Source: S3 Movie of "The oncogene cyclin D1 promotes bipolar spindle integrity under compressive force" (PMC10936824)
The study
The authors compare human MCF10A breast epithelial cells that stably overexpress the oncogene cyclin D1 with control cells carrying only a puromycin resistance gene. They look at mitotic spindle architecture and at how spindles respond when live cells are flattened in a PDMS microfluidic confiner.

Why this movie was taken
Most compressions in the study used the proteasome inhibitor MG132 to prevent anaphase entry. Here a control cell is compressed without MG132, so that it can be followed into late mitosis. The confiner has 4 µm pillars (5 µm in the other experiments). In the standard protocol, vacuum lowers the device over 4 min and compression is then held for about 70 min. Two panels show the same field: left, a transmitted-light view (apparently phase contrast; not stated); right, spinning disk confocal fluorescence of microtubules, labelled with SiR-tubulin. Printed clock in min:sec, from -06:26 (labelled "before compression") to 74:43; zero is presumably compression onset. Scale bars 5 µm. The frame interval is not stated.

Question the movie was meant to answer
What happens to the spindle and the cell during sustained compression when anaphase entry is not blocked?

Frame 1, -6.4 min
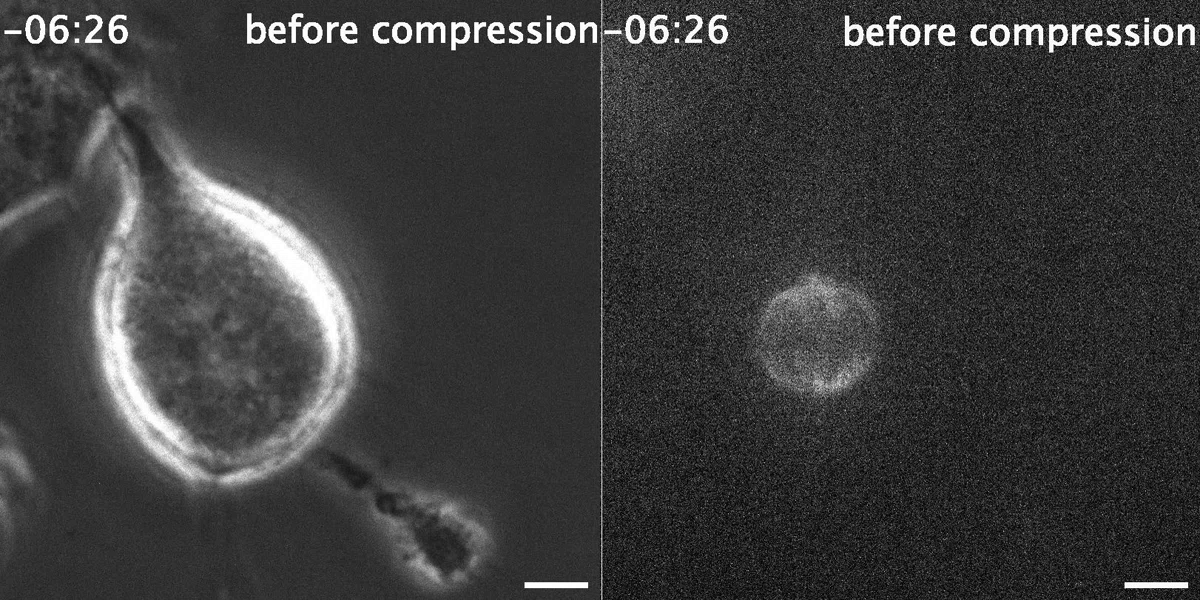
This MCF10A control cell has rounded up for mitosis, and its microtubules have gathered into a compact array that probably represents an early spindle. In a working spindle, dynamic microtubules spread from two poles, attach to kinetochores and align the chromosomes, while motors and crosslinkers set its length and width. The spindle checkpoint holds the cell until the kinetochores are attached. The APC/C then marks securin and cyclin B for destruction by the proteasome, which permits anaphase. Without MG132 that exit stays open, so the experiment asks whether a spindle squeezed toward 4 µm can keep its shape and poles, and still divide the cell.

The cell is not yet compressed. Its thick phase halo fits a tall, rounded body about 20 µm across, still tethered by a tapering stalk toward a neighbour and, on the opposite side, by a thin strand ending in a small mass, probably adhesive remnants left as it retracted. SiR-tubulin outlines a nearly round structure about 10 µm wide, with brighter patches at two opposite ends, likely the poles, and a dimmer middle where the unlabelled chromosomes probably lie. This suggests prometaphase, although late prophase or metaphase cannot be excluded without a DNA marker.

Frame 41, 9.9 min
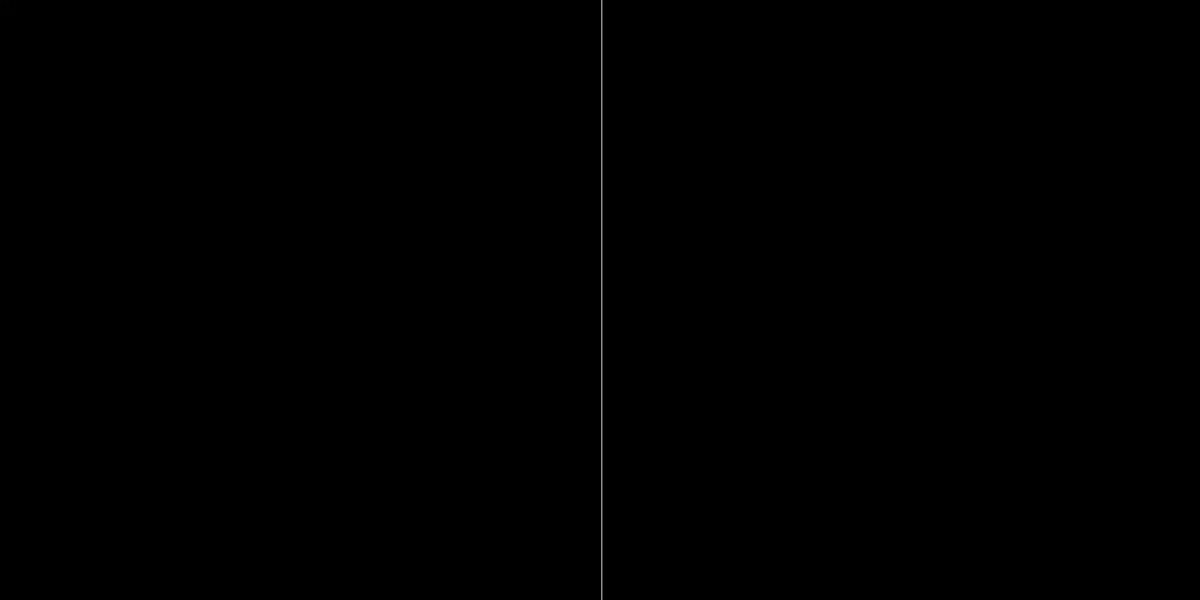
The movie shows nothing of the cell's response here. It holds the -06:26 image, printed clock included, then goes blank in both panels, so the calculated 9.9 min is not a biological time point. The SiR-tubulin signal, the phase image and the clock all vanish together, so this is a break in the recording or an edit before the compression sequence, not microtubule loss or cell death.

The last state we know is therefore still the rounded, uncompressed cell with its probable early spindle. The unchanged image is no evidence that the spindle was stable or that mitosis paused. During the unseen interval the spindle probably kept attaching and aligning chromosomes, since nothing was yet flattening it. When the cell reappears, a difference in spindle shape could come from flattening, from normal mitotic progress over the missing minutes, or from both.

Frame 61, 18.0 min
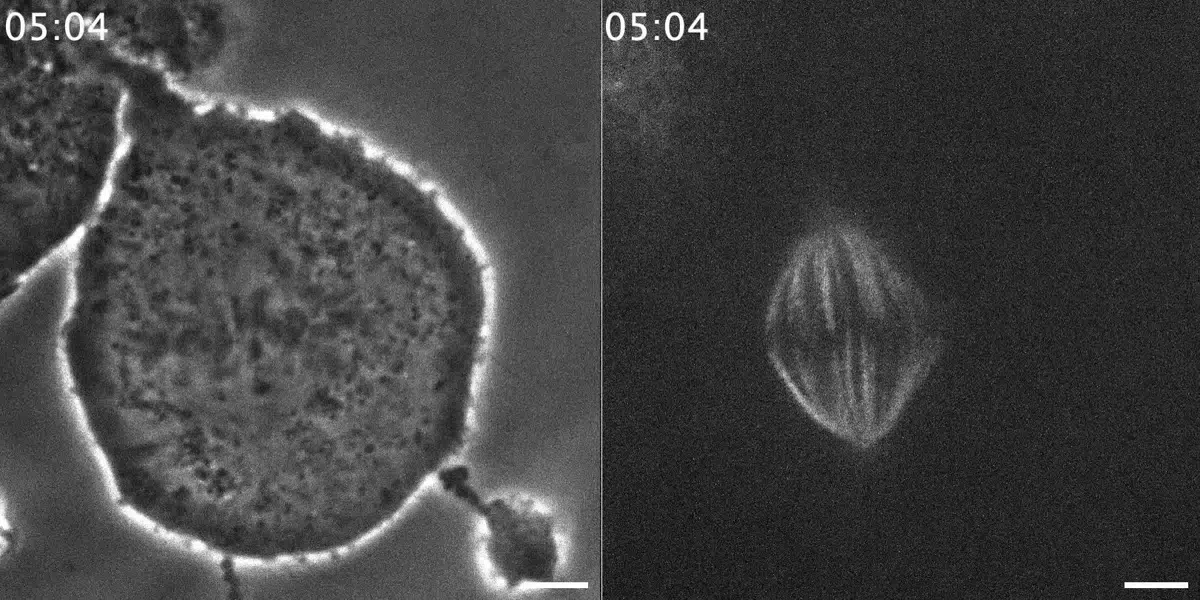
The control cell is now flattened, and it holds a clear bipolar spindle. By the printed clock (05:04), its outline has spread from about 20 to about 34 µm. A 20 µm sphere pressed into a disc that wide would be roughly 4-5 µm tall, so the spread fits confinement without much volume loss. The thick halo of the rounded cell has thinned to a rim.

The SiR-tubulin array has grown from about 10 µm to roughly 18 µm long and 14 µm wide. Thick bundles, probably kinetochore fibres, run from both poles toward a dim equator, where dark bodies in the transmitted view are probably chromosomes. This looks like metaphase or late prometaphase. One pole is tightly focused, the other blunter, perhaps because flattening splays its fibres or tilts it out of focus.

Squeezing probably widened the spindle passively, while its lengthening may also need microtubule growth and motor sliding. In other compressed mammalian cells, spindles widen and lengthen similarly. The unseen 11.5 minutes leave normal maturation as a contributor. Anaphase has not visibly begun.

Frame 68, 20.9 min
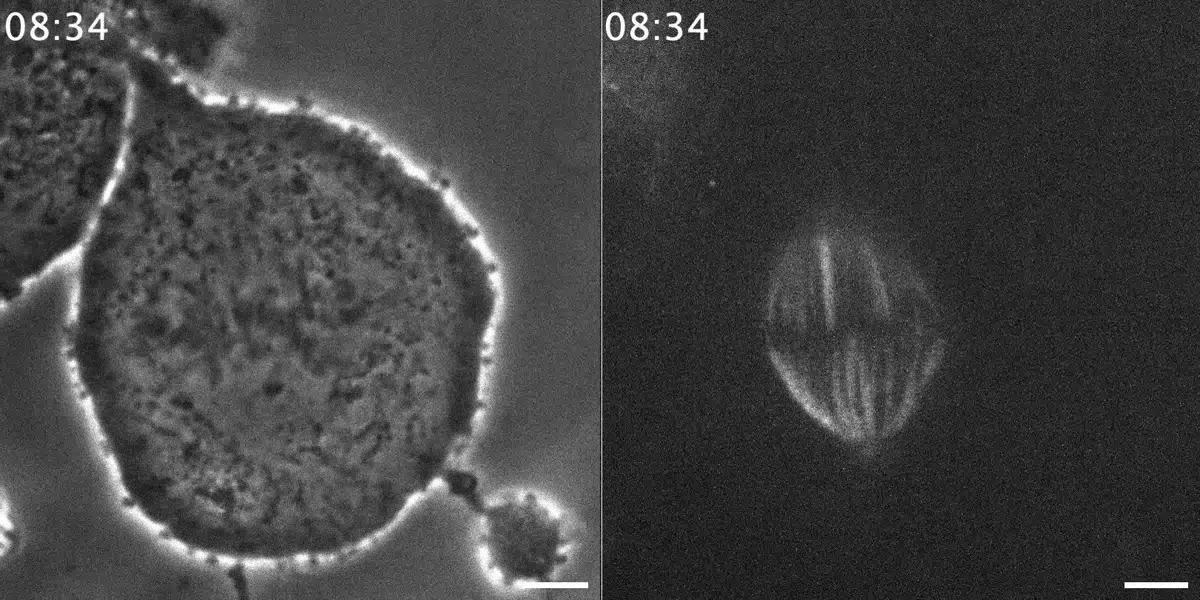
The spindle is holding a metaphase-like state under sustained load. Between 05:04 and 08:34 it stays about 18 µm long and 14 µm wide, and the cell's spread area barely changes, so most of the flattening was already over by 05:04 and pushing and pulling forces within the spindle now roughly balance.

Its halves are becoming less alike. The sharper pole still gathers several bundles, while in the half with the blunter pole the fibres fade until one bright bundle and a fainter one dominate. Kinetochore fibres there may be splaying or losing microtubules, but tilting out of the thin confocal section could look the same.

Dark, probably chromosomal bodies remain at the equator, with no separation into two sets. One persists off the plate, inside the better-focused half. If it is an unaligned chromosome rather than a vesicle, it could keep the spindle checkpoint active and delay anaphase; 3.5 minutes is too short to call this an arrest.

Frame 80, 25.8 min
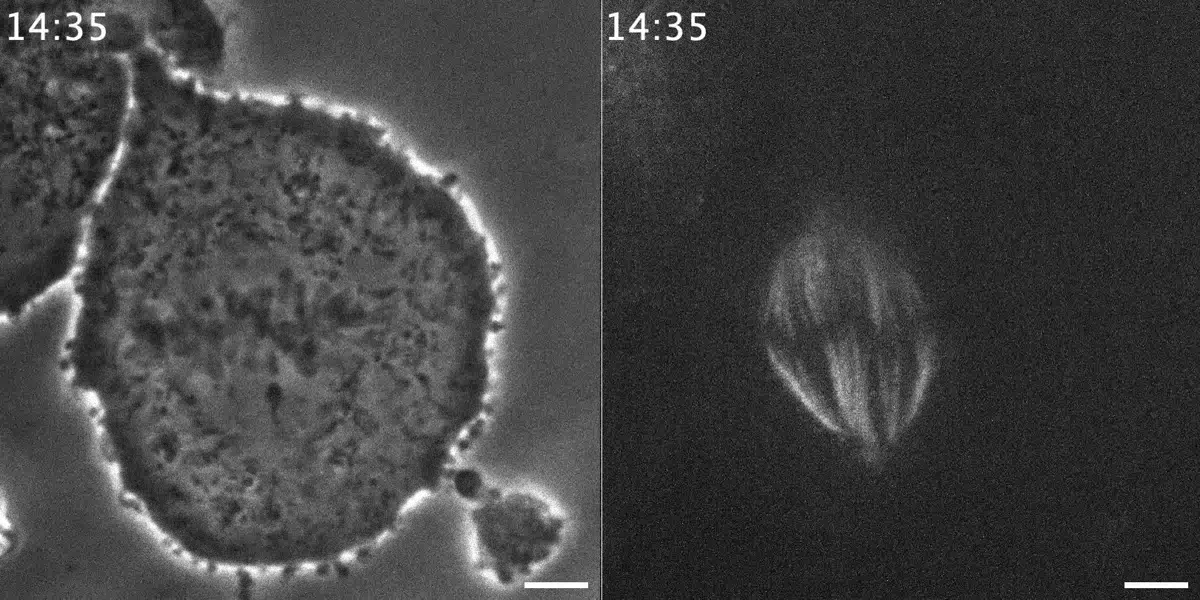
The cell remains in a metaphase-like state, still load-bearing and bipolar at 14:35, with no separation of chromosome sets. The spindle keeps roughly its 18-20 µm length and 13-14 µm width, and the cell's spread area is steady, so the balance reached earlier persists while individual fibres are reorganised.

In the half with the blunter pole, the single dominant bundle softens and several dimmer bundles become visible beside it, most clearly from about 12:35. This weakens my earlier suggestion of fibre loss there and favours tilt or shifting focus, though microtubule turnover could contribute. In the opposite half, central fibres now look gathered into a thick bundle, but the outer ones fade before reaching the pole, which may be loosening or leaving the optical section.

The probable chromosomes form a clearer, ragged equatorial band extending past the spindle's sides. The off-plate body has barely moved in six minutes. If chromosomal, it may be poorly attached and could be prolonging checkpoint signalling.

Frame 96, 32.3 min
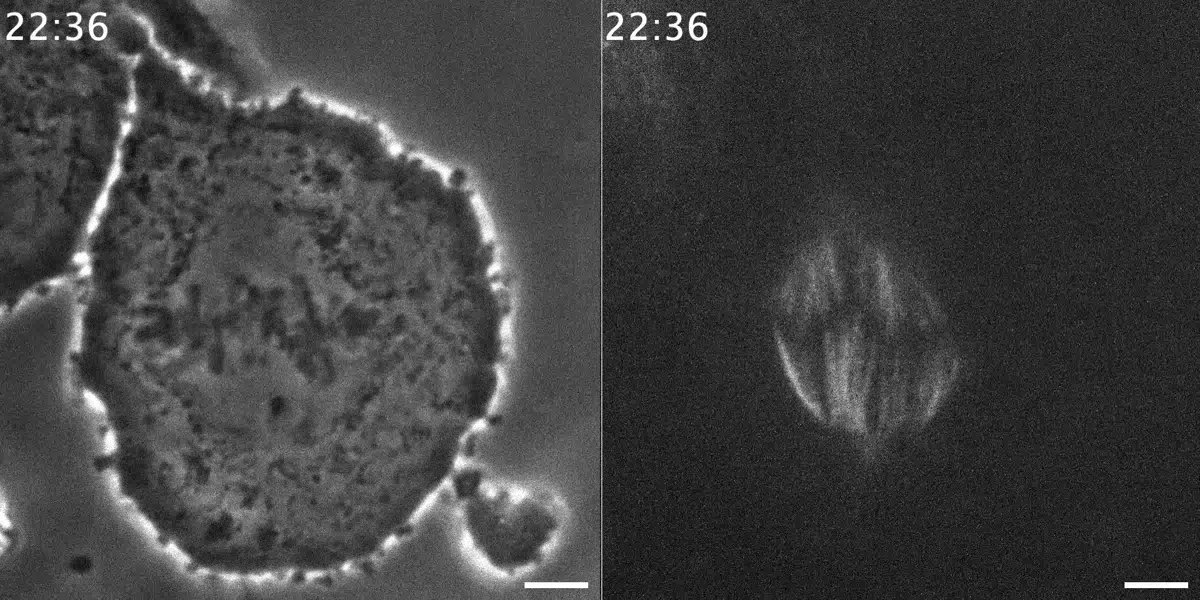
The spindle remains bipolar and pre-anaphase at 22:36, but the better-focused pole is starting to lose its taper. Its fibre bundles, which converged to a point at 14:35, now end along a broader front with only a faint tip beyond, changing gradually from about 20:06. Sustained flattening may be straining the NuMA- and dynein-dependent crosslinks that gather minus ends in other mammalian spindles; poles tilting out of the optical section could look similar. The opposite half shows more distinct bundles, so the halves look more alike again. The spindle widens only slightly, to about 14 µm, so it is being reshaped rather than collapsing.

Individual chromosome arms probably now stand out in the ragged plate, but no two sets separate. The off-plate body still has not joined. The cell has held this state for at least 17 minutes, consistent with the checkpoint delays seen in other confined cells, though without an uncompressed comparison here a delay remains unproven.

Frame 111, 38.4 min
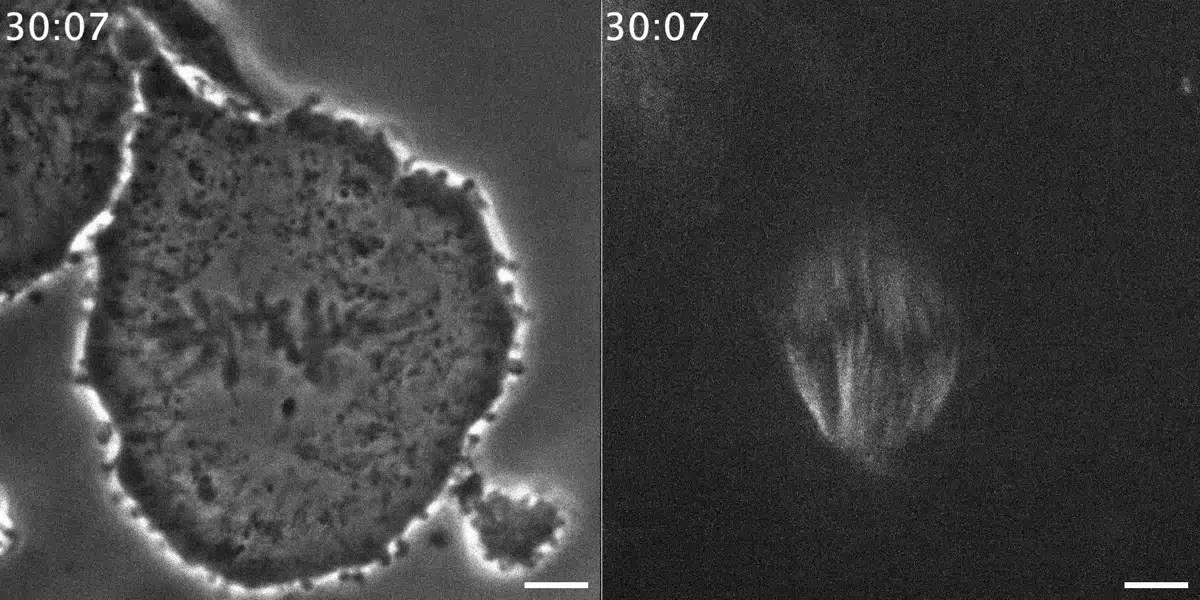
The spindle is still bearing the load without entering anaphase at 30:07. It stays about 20 µm long and 14 µm wide, and the probable chromosomes form a single ragged equatorial plate, now at least 25 minutes after this state first appeared.

The better-focused pole regains its taper between about 24:07 and 27:37, so the broadening I described at 22:36 was not steady loss of focus. By 29:07-30:07, bright bundles on one side gather short of the fainter tip, beside it. Their minus ends may be separating from the main pole, but a tilted pole would look similar. Fibres in the opposite half dim and blur, through a focus shift, bleaching or microtubule loss.

Slender arms splay outward from the plate more distinctly, perhaps because flattening brings them into one plane. The off-plate body persists in the granule-poor spindle zone. Its compact, round form differs from those arms, so a vesicle remains plausible and its role in checkpoint signalling is unproven.

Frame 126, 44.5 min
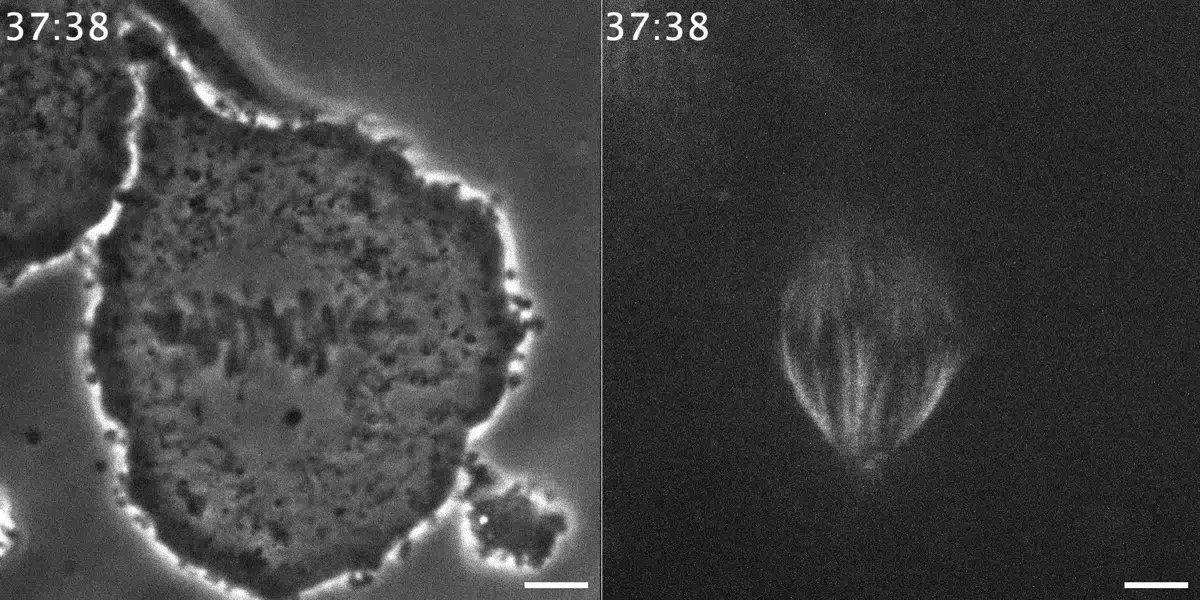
The spindle is refocusing its better-resolved pole under load, still without entering anaphase at 37:38. At 30:07 its bright bundles stopped to one side of the tip. From about 32:37 the outer bundle on the opposite flank sharpens, and by 35:08-37:38 both flanks and the central fibres converge on one point. This weakens my suggestion that minus ends were separating from the pole. Either NuMA- and dynein-type crosslinking regathered them, or the pole tilted back into the optical section. The opposite half stays dim and its pole indistinct.

The probable chromosomes settle into a straighter, comb-like plate, many arms lying along the spindle axis. The plate spans about 20 µm, while the microtubules span about 14 µm, so its outermost chromosomes may be poorly served by fibres, or their fibres may be too faint to see. Such chromosomes could sustain checkpoint signalling. The round off-plate body has barely moved while the plate tidied itself, which favours a vesicle over a chromosome still congressing. The metaphase-like state has now lasted at least 32 minutes.

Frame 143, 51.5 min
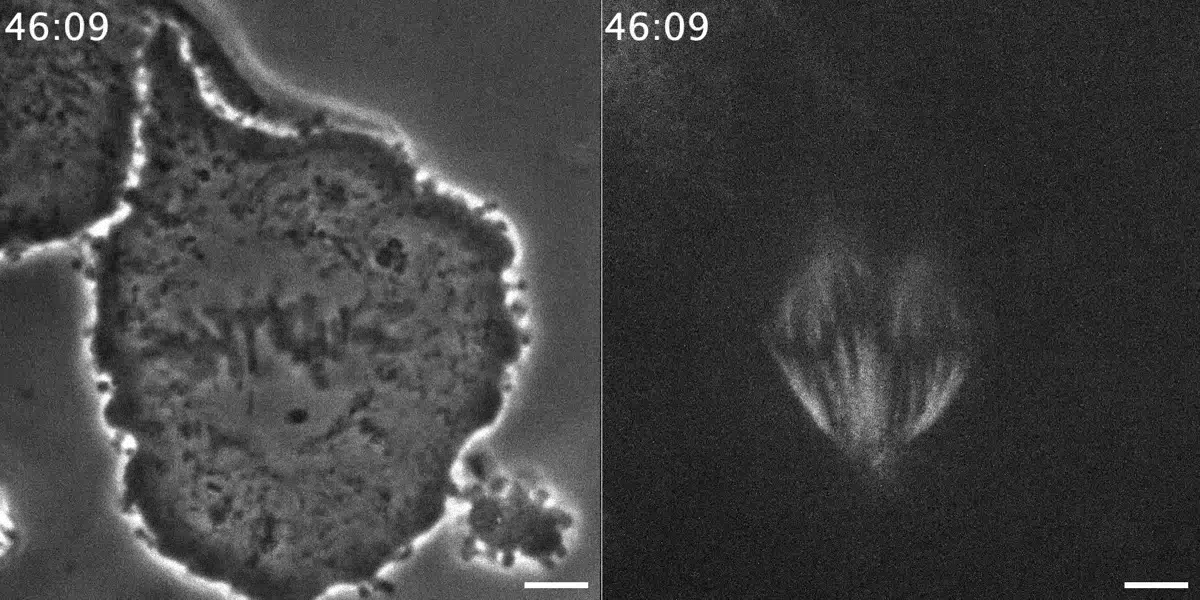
The spindle still has not entered anaphase at 46:09, at least 41 minutes after this state appeared, but its less focused half is dividing into two groups of fibres. A dim gap opens there by about 40:39 and persists, with one group brightening most clearly around 44:39. The groups' faint ends lie several micrometres apart, so the blunt pole may be splitting as load strains its pericentriolar material or minus-end crosslinks. Other confined mammalian cells do form split or extra poles under compression. A tilted half with central fibres outside the optical section could also look cleft, and no second pole is resolved.

The opposite pole stays gathered, so any failure of cohesion is one-sided. The spindle widens slightly, to about 15-16 µm. The probable chromosomes remain in one ragged plate, with some slender arms extending toward the focused pole; without two separating sets, these are not evidence of anaphase. The round off-plate body still barely moves, again favouring a vesicle.

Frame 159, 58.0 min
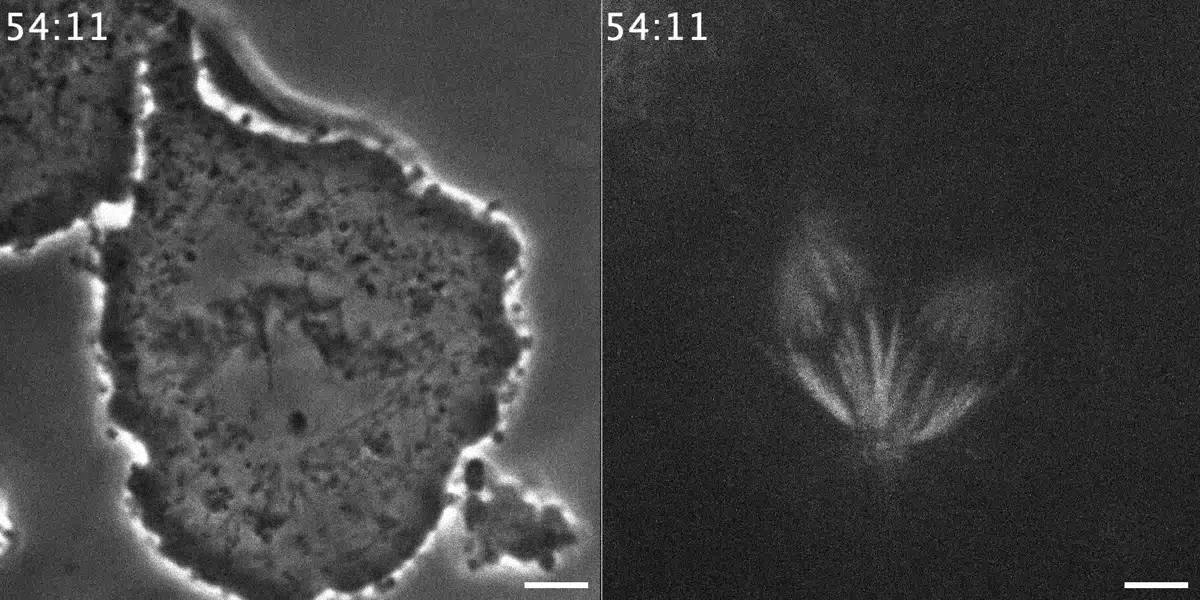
The spindle is changing from bipolar to apparently tripolar under load: the less focused half, cleft at 46:09, now opens into two diverging lobes. They lie nearly parallel until about 48:40, then the outer lobe swings away from 50:10, and by 54:11 their faint ends are roughly 16 µm apart, up from about 7 µm. The spindle widens to about 20 µm, while the opposite pole still gathers its fibres.

The probable chromosome plate bends over the same minutes into an arch around the focused pole, and granule-poor zones now lie beyond it on both sides of the cleft. Plate and organelles reorganising together make tilt, which I kept open earlier, an unlikely sole explanation. The blunt pole has probably split, by fragmenting pericentriolar material or separating centrioles, and motor forces then push the halves apart; without a centrosome marker these cannot be distinguished.

No separated chromosome sets are resolved, so anaphase is still not evident at least 49 minutes after this state appeared.

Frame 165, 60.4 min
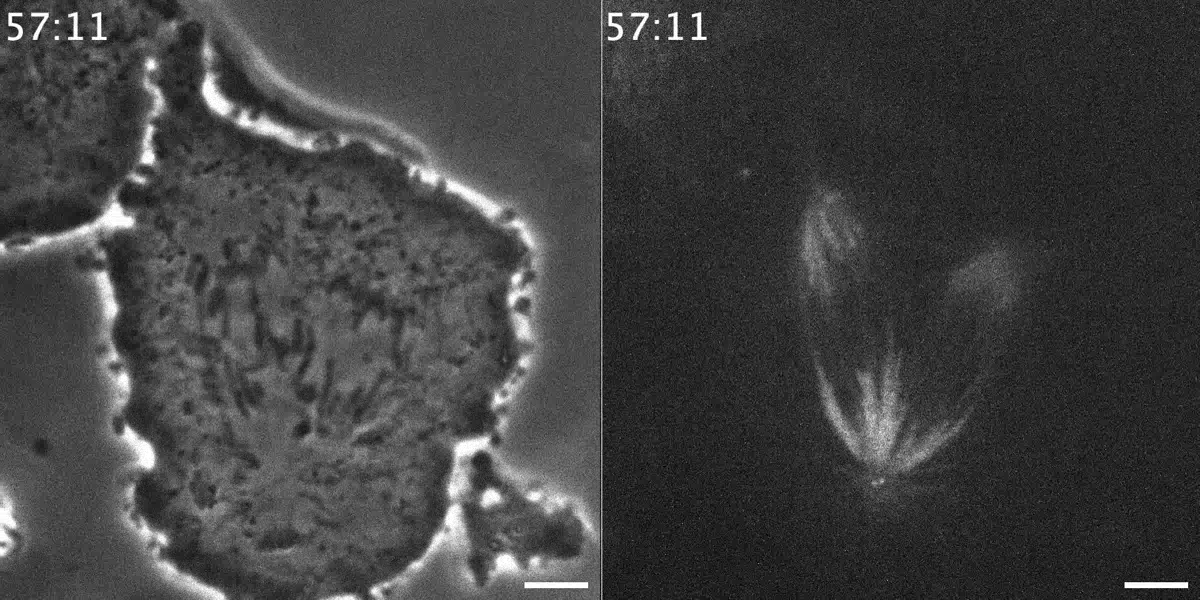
The control cell has entered anaphase, and its chromosomes are separating across a three-armed spindle. The plate is still intact at 54:40, loosens by 55:11 and splits from 55:41. By 57:11 rod-like chromosomes trail toward the focused pole and toward both lobes. This abrupt, widespread release fits APC/C activation and separase cutting cohesin, so the checkpoint probably delayed exit for about 50 minutes rather than blocking it, and a tripolar layout did not prevent it.

The fibres in the lobes become shorter and more compact, as expected when kinetochore fibres depolymerise (anaphase A). The focused pole moves about 3 µm away, stretching the spindle from about 18 to 23 µm (anaphase B), while faint curved microtubules still link the halves along both flanks.

Some chromosomes remain between the sets, perhaps lagging through merotelic attachments or simply still moving; unequal segregation is likely. The round off-plate body stayed put as anaphase began, so it was not blocking exit and is probably a vesicle. No definite cleavage furrow has formed.

